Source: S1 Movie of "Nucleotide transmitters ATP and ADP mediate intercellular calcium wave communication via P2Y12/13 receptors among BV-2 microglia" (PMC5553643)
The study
The authors poke a single BV-2 cell (an immortalised mouse microglial line) in culture with a glass microelectrode (tip about 1 µm) to imitate a local injury, record cytosolic calcium in the field, and test with drugs and added nucleotides what governs any response.

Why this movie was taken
It is part of the basic description of the mechanical stimulus; no drug treatment is mentioned for it. Cells on glass coverslips are loaded with the calcium dye Fluo-4 AM (brighter when calcium rises) and imaged by widefield fluorescence with a 40× oil objective, 50 ms exposure, one image per second. The single panel is in pseudocolour; in the matching figure, relative calcium change runs from black (lowest) to white (highest), so cells at baseline may not be visible. The microelectrode is not identified in the supplied frames. The printed clock runs from 0 to 35 s in the usable frames; the exact moment of the poke is not stated. No scale bar is seen in the supplied frames.

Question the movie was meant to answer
Does calcium change after one cell is mechanically stimulated, and if so when, where and for how long?

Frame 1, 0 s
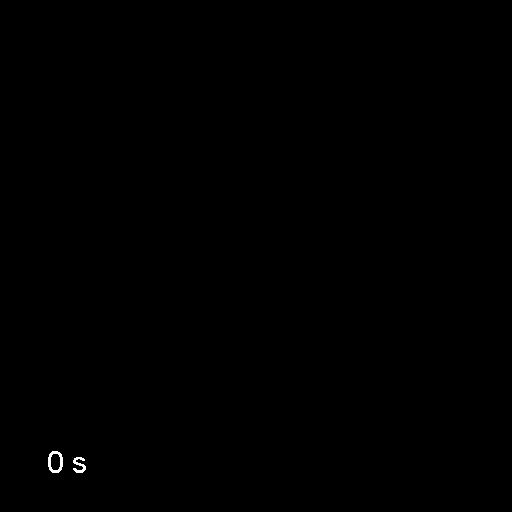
BV-2 cells are an immortalised line of mouse microglia, the brain's resident immune cells, which sense damage and respond to it. A resting cell of this kind typically holds cytosolic calcium near 100 nM, roughly ten thousand times below the medium, by pumping it out across the plasma membrane and into the endoplasmic reticulum. That gradient lets calcium act as a fast alarm: it can enter through a membrane tear, stretch-sensitive channels or ATP-gated P2X receptors, or leave the reticulum through IP3 receptors when P2Y receptors detect nucleotides. In other work, injured cells leak ATP, which can alert neighbours; gap junctions are another possible route. The poke to one cell tests whether calcium rises there at all, whether the rise stays private or reaches other cells, and how quickly pumps clear it.

At 0 s no cell shows calcium above its baseline: the field is empty even when brightened 16-fold. Because Fluo-4 is displayed here as relative change, this darkness most likely means quiet cells at rest, not absent cells or zero calcium. The frame therefore shows neither where the cells lie nor which will be touched, and small fluctuations below the display floor would be hidden. Any signal that appears later can be read as a departure from this quiet state.

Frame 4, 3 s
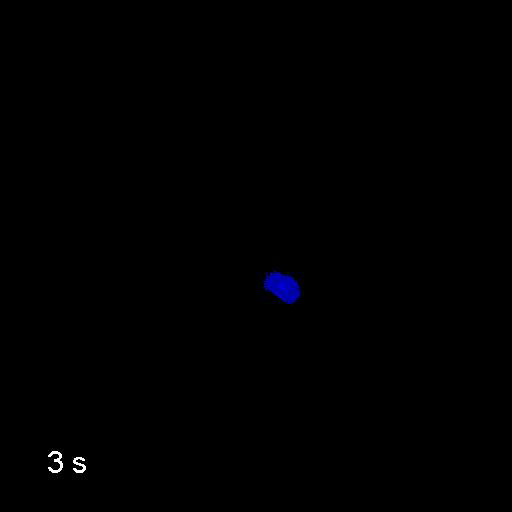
One cell has raised its cytosolic calcium while every other cell stays at baseline, and it is probably the poked one. Fluo-4 shows nothing at 1 s and only a barely detectable trace at 2 s, at one end of where this cell then appears; by 3 s the signal fills what looks like the whole cell body. The rise therefore crosses the display threshold throughout the cell within about a second. That trace might mark where calcium first rose, but it is too weak to be sure.

This speed fits calcium pouring in through a membrane tear or stretch-sensitive channels and spreading by diffusion, which can cross a small cell in about a second; release from the reticulum could help carry it. The frames cannot separate these sources. The level is still low on the relative scale, so the rise may be just beginning. No neighbour has yet shown a detectable response to any released ATP or gap-junction signal.

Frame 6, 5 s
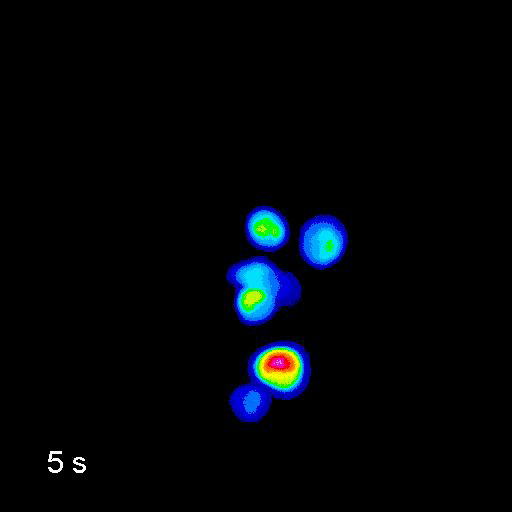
The calcium response is no longer private: within two seconds of the first cell's rise, nearby BV-2 cells signal too. By 4 s the lobed cluster touching the first cell, probably two or more cells, and one separate neighbour have responded. A second neighbour shows only a crescent on its edge nearest the first cell, then lights throughout by 5 s, as if the stimulus arrived from that side. Two more distant cells on the opposite side also switch on between 4 and 5 s.

Visible gaps favour a diffusing messenger such as ATP, which can cross tens of micrometres in about a second, though thin connecting processes could be hidden. One distant cell responds most strongly, so each cell probably releases or admits its own calcium rather than receiving a diluted share. Similarly distant neighbours differ in timing, perhaps reflecting receptor sensitivity.

Contrary to my earlier suggestion of a beginning rise, the first cell stays dim; dye leakage is possible, but its identity as the poked cell is less certain.

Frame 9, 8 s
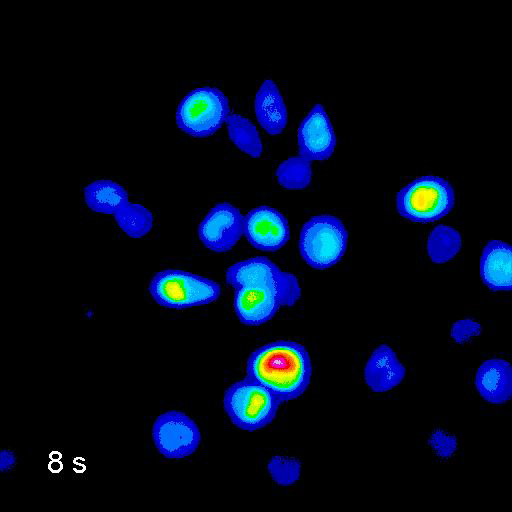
The alarm is now spreading outward to BV-2 cells on every side of the first responders, from about seven signalling cells at 5 s to roughly twenty-five at 8 s, when it already touches cells at the nearest edge of the field. A few more join at 6 and 7 s, then about a dozen at 8 s, mostly farther out. This pattern supports a source near the first cell, partly restoring it as the poked candidate. Many recruits stand isolated, so a diffusing messenger such as ATP fits better than gap junctions. The frames cannot show whether responding cells release more ATP and relay the signal.

The order is irregular: one cell toward the periphery responds at 6 s, before some nearer cells. Response size does not simply fall with distance either; a peripheral cell climbs from a low rise to a strong one between 7 and 8 s. Differences in receptors or calcium stores probably contribute. Most early responders hold their calcium with only slight declines, so influx or store release still roughly balances pumping.

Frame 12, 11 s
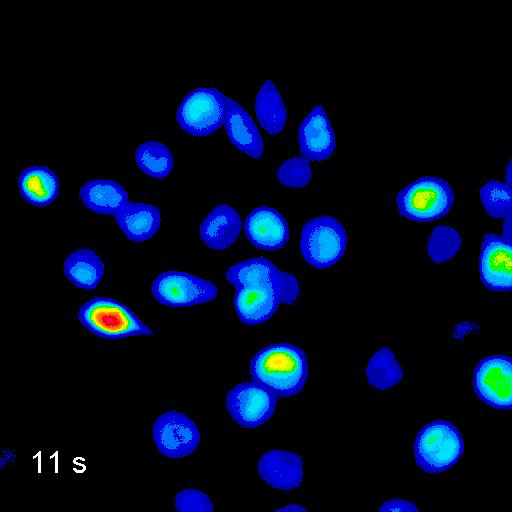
The alarm is still recruiting BV-2 cells at the periphery while those that answered first begin to recover. About ten more cells respond, nearly all in the outer part of the field, and the strongest early responder steadily loses calcium, as does the tailed cell near the first cluster. Pumps there now probably outpace entry or release, perhaps as receptors desensitise or the messenger thins out.

The late cells are not simply weaker. One spindle-shaped cell goes from a barely detectable speck at 8 s to the highest level in the field at 11 s. That favours each cell amplifying a threshold signal, for example through P2Y receptors and IP3-driven store release, though P2X entry remains possible. The spindle's neighbour crosses the display threshold only between 10 and 11 s, after a more distant cell did at 9 s, so sensitivity or latency still modifies arrival order. One weak peripheral response is already fading, so durations also differ.

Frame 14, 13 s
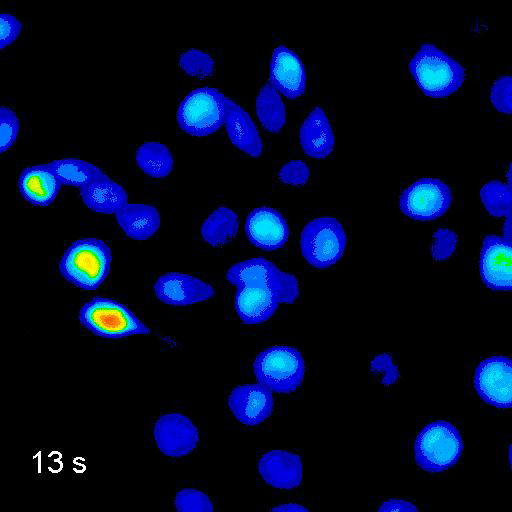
The calcium alarm fills in the outer field, while recovery spreads among cells already responding. About eight more BV-2 cells join by 13 s, mostly at the outer margin; cells at the nearest edges had answered earlier, from 8 s, so the signal reaches different sides at different times. The strongest early responder loses much of its remaining rise, and several weak responders sink toward the display floor, so their outlines break up as calcium falls, not because the cells shrink. Removal probably now exceeds entry and release in most of these cells.

Contact does not set timing or strength. One new cell goes from undetectable at 12 s to a moderate rise at 13 s, although the cell it touches responded earlier and is weaker and fading; passive calcium flow from that partner cannot explain this, though IP3 passing through a junction could. Another recruit lights first at the end touching a strongly active neighbour, perhaps a local relay. The spindle's neighbour jumps within a second and then holds, again suggesting amplification inside each cell.

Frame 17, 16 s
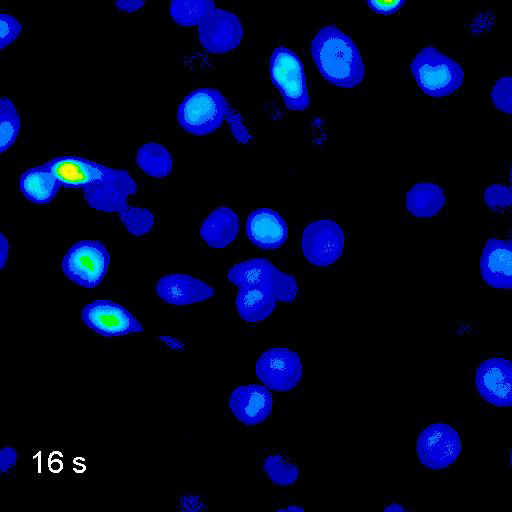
Recovery and recruitment now overlap: most BV-2 cells that answered earlier are clearing calcium, while about eight more join, chiefly near the upper edge, so that around forty cells are visible at 15–16 s, slightly more than at 13 s. The spindle falls steadily from its high level, and several weak responders in the upper part of the field fade to specks. Removal into the reticulum and across the membrane probably exceeds entry there, though falling messenger or receptor desensitisation could be what ends the supply. The cluster touching the first cell still keeps a low rise.

Late cells can still respond strongly. One at the upper edge, the last side to be reached, climbs steeply between 15 and 16 s, again unlike a simply diluted signal. In the chain of touching cells, one jumps from weak to strong between 13 and 14 s, while a partner declines and others dim. Direct contact therefore does not equalise calcium; each cell seems to run its own transient, typically quick to rise and slower to fall. One early responder near the first cluster stops falling at 14 s and roughly doubles its small rise by 16 s, a hint that a cell may signal more than once.

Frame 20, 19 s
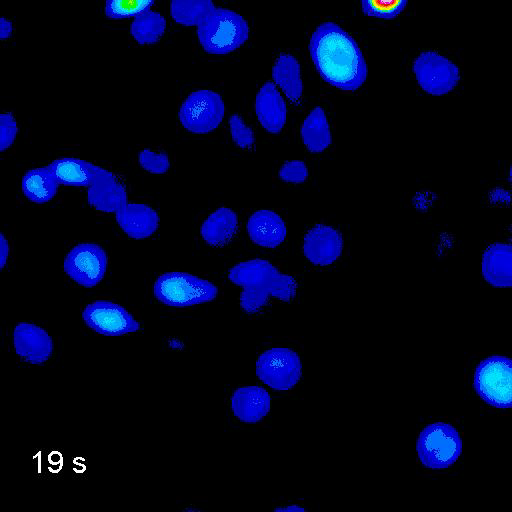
Recovery continues, but several BV-2 cells now raise calcium a second time. The tailed cell near the first cluster, which had been declining, climbs steadily to 19 s. A large right-edge cell nearly doubles its remaining rise between 16 and 18 s. Three weak cells in the upper middle, reduced to specks or nearly so, regain visible calcium by 18 or 19 s. A weak cell toward the right, which had responded from 6 s and cleared, reappears at 17 s and nearly clears by 19 s.

These rises start at different times, in cells near others that are still falling, so no second front sweeps the field. They could reflect IP3-receptor feedback that releases calcium again once stores and channels recover, or fresh nucleotide from later responders. In other BV-2 cultures, modest ATP evoked oscillations attributed to P2X4 entry, and P2Y responses were barely detectable (PMC5083710), so repeated entry is a third possibility.

A few first responses continue too. The late cell at the upper edge reaches its own peak, close to the strongest response so far, another at that edge peaks at 18 s, and an oval cell at lower left first appears by 18 s. Meanwhile the strong chain cell, the spindle and the first cluster keep losing calcium.

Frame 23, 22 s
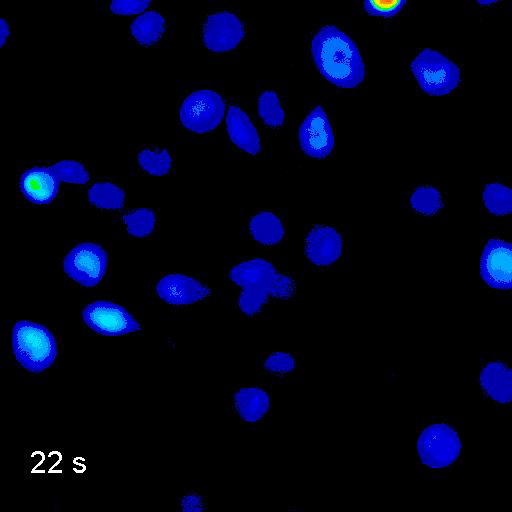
Recovery and renewed signalling now run side by side, so the field is a patchwork of separate calcium transients rather than one advancing front. About a dozen BV-2 cells reach a second, usually smaller, peak between 19 and 22 s, roughly 7–13 s after their own first peak, as if each must recover before it can signal again. The tailed cell's second rise is over: it stays raised to 20 s, then falls to a low level by 22 s. Several weak central responders drop below the display floor as pumps outpace supply.

The teardrop cell in the upper middle and one right-edge cell climb again, while the oval cell at lower left is still completing its first rise, over several seconds. In the chain, the end cell, fading since its first peak, rises again and overtakes its touching partner by 21 s while that partner fades. Calcium cannot have flowed passively uphill, so the end cell probably releases or admits its own, though IP3 could still pass between them.

The other right-edge cell loses nearly half its second rise between 20 and 21 s and most of it by 22 s. Local stores, receptor state and clearance probably set each time course.

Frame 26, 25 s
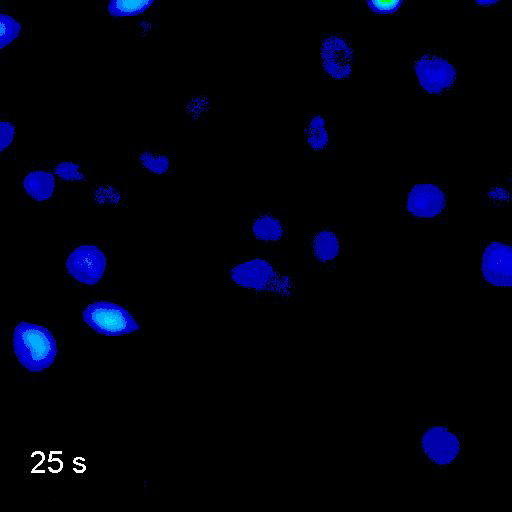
Clearance now clearly outweighs renewed signalling: about ten BV-2 cells sink below the display floor between 22 and 25 s, including the tailed cell and those below the first cluster. Removal into the reticulum and out of the cell probably exceeds a fading supply, though cells lost from view may still be slightly above rest. The teardrop cell's renewed rise has also reversed. Part of the first cluster disappears while a touching part stays weakly raised and the first responder persists as faint patches, supporting separate cells there.

Recovery rates differ sharply. The chain's end cell loses most of its second rise in three seconds, while the neighbouring pair at lower left falls only slightly, perhaps because entry or release persists longer there.

Signalling has not stopped at the margins, but it is mostly repeat signalling. One left-edge cell, which had cleared by 20 s, climbs again from 22 to 24 s; another, also cleared, becomes faintly visible by 24–25 s; and an upper-edge cell that peaked at 18 s jumps between 24 and 25 s. Gaps of about 8–10 s or more again fit cells that recover and signal again, by store release or renewed entry, though residual or relayed nucleotide could drive them too.

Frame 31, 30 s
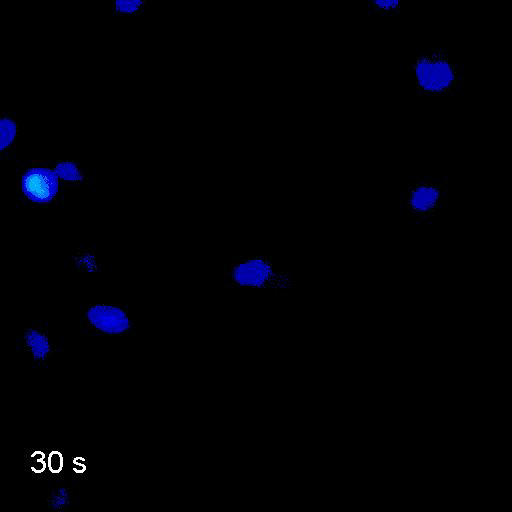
Recovery now dominates: visible BV-2 cells fall from about two dozen to half that between 25 and 30 s, as removal into the reticulum and out of the cell probably outruns entry and release. The lower-left pair, which I noted as holding its calcium, now declines steadily, so its persistence was only a delay. The two strong upper-edge cells follow different courses: one simply continues the slow decline it began around 20 s, while the other completes a second transient, peaking at 26 s and low by 29 s. A weakly raised central cell in the first cluster barely changes, suggesting low-level supply still balances clearance there.

Individual cells can still fire. The round cell at the end of the chain, weakly raised until 28 s, jumps at 29 s and stays raised at 30 s, although its touching partner remains weak. This is its third rise, after peaks near 12 and 21–22 s, so it repeats about every nine seconds, each peak smaller than the last. So regular a rhythm in one cell, with no visible front, favours an internal cycle such as IP3-driven store release, or repeated entry, while the nucleotide lingers; fresh nucleotide pulses remain possible.

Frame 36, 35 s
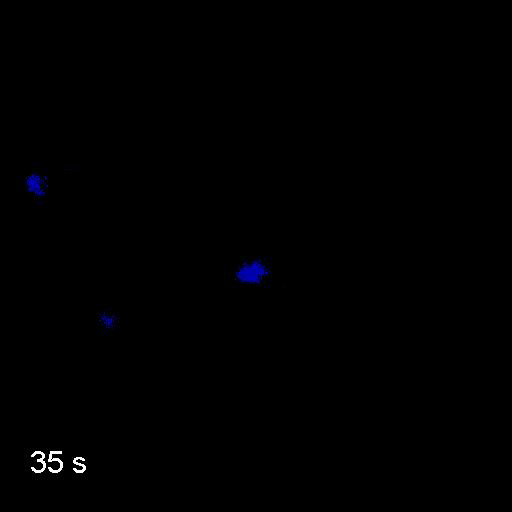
The calcium alarm is nearly over: BV-2 cells with a visible rise drop from about twelve to three, and no cell makes a new strong rise. Removal into the reticulum and across the membrane now probably meets little fresh supply. The messenger may have thinned out or, if it is ATP, been broken down by surface ectonucleotidases such as CD39, which microglia carry (PMC9868579); receptor desensitisation would look the same.

The round cell at the end of the chain loses calcium steadily from 30 s and is patchy by 35 s, so its third rise was a transient of roughly six seconds. The left-edge and right-hand cells sink to or near the display floor within one second, while the spindle, once the strongest cell in the field, is still just visible at 35 s. The central cell in the first cluster shrinks slowly toward the floor, so weak supply probably still offsets much of its clearance.

Across the movie to here, calcium rises from 2–3 s, reaches the nearest edge of the field at 8 s and the upper edge only at 14–16 s, and largely clears by 35 s. Such recovery suggests that most cells were signalled to rather than torn, though residual elevations below the floor would be hidden.

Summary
Resting microglia keep cytosolic calcium very low, so entry through the membrane or release from the reticulum can raise it within a second, and pumps then clear it. At 0 s no BV-2 cell shows a rise. A trace at 2 s becomes a whole-cell rise in one cell at 3 s, about seven cells signal by 5 s and roughly twenty-five by 8 s. The signal reaches the nearest edge of the field at 8 s and the upper edge at 14–16 s, when about forty cells are visible. Visible gaps between cells favour a diffusing messenger, probably ATP, over gap junctions alone, though this movie tests neither.

Distance from the first cell predicts the order of response well (rank correlation about 0.8) but not its size: some peripheral cells respond strongly, and some nearer cells respond late. Most rises are quicker than their falls (median about 2 s from half to peak, 5 s back to half). From about 11 s early responders lose calcium while others are still joining. From about 16 s roughly twenty cells rise a second time, usually more weakly and about 10 s after their own first peak, turning the field into a patchwork of separate transients. Clearance dominates after 22–25 s; three cells remain visible at 35 s and the last fades by about 42 s. Each cell seems to set its own size, duration and repetition, probably through its receptors, stores and pumps.

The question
Largely answered. Calcium clearly rises, first in one cell (2–3 s), then in neighbours (4–5 s), through much of the field by 8 s and to its last edge by 14–16 s. Most visible rises are gone by 35 s and all by about 42 s, after which the field stays dark to 54 s. The response thus lasts about 40 s, while single rises can last only a few seconds.

The poke's moment and target are not shown. The first responder is probably the poked cell, but it stays dim, whereas in poked astrocyte cultures the touched cell rises most (PMC5640625); dye leakage could explain this. The true delay and the link to injury remain inferred. The field truncates the spread, and the display hides baseline cells and small residual rises. The messenger and calcium source cannot be identified.

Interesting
1. Late, distant cells can respond more strongly than near ones, and touching cells differ in level and timing (11–22 s). Each cell may amplify a threshold signal according to its own receptors and stores. The pattern is clear, the cause uncertain. Applying uniform ATP to the same cells would show whether the differences persist. One BV-2 study found P2Y responses barely detectable and P2X entry dominant (PMC5083710), so store depletion, P2Y block and calcium-free medium should all be tried.

2. Many cells rise again while neighbours fall, such as the tailed cell (peaks 8 and 19 s) and the teardrop cell (9 and 22 s); the chain's end cell peaks three times, near 12, 21 and 30 s. I am confident of the rises, and that no second front is seen, but not of the cause: a cycle inside each cell, through IP3 receptors or P2X entry, or fresh nucleotide from others. Isolated cells under steadily perfused ATP should still repeat if the rhythm is internal.

3. The first responder and a cell touching it stay weakly raised unusually long; the touching cell outlasts every other, to about 42 s. They might have slight membrane damage, prolonged receptor input or a gap-junction link, which prolongs calcium rises near the poke in astrocytes (PMC5640625). This is a guess from two cells. Repeated pokes with propidium iodide, calcium-free medium and a junction blocker would separate these.

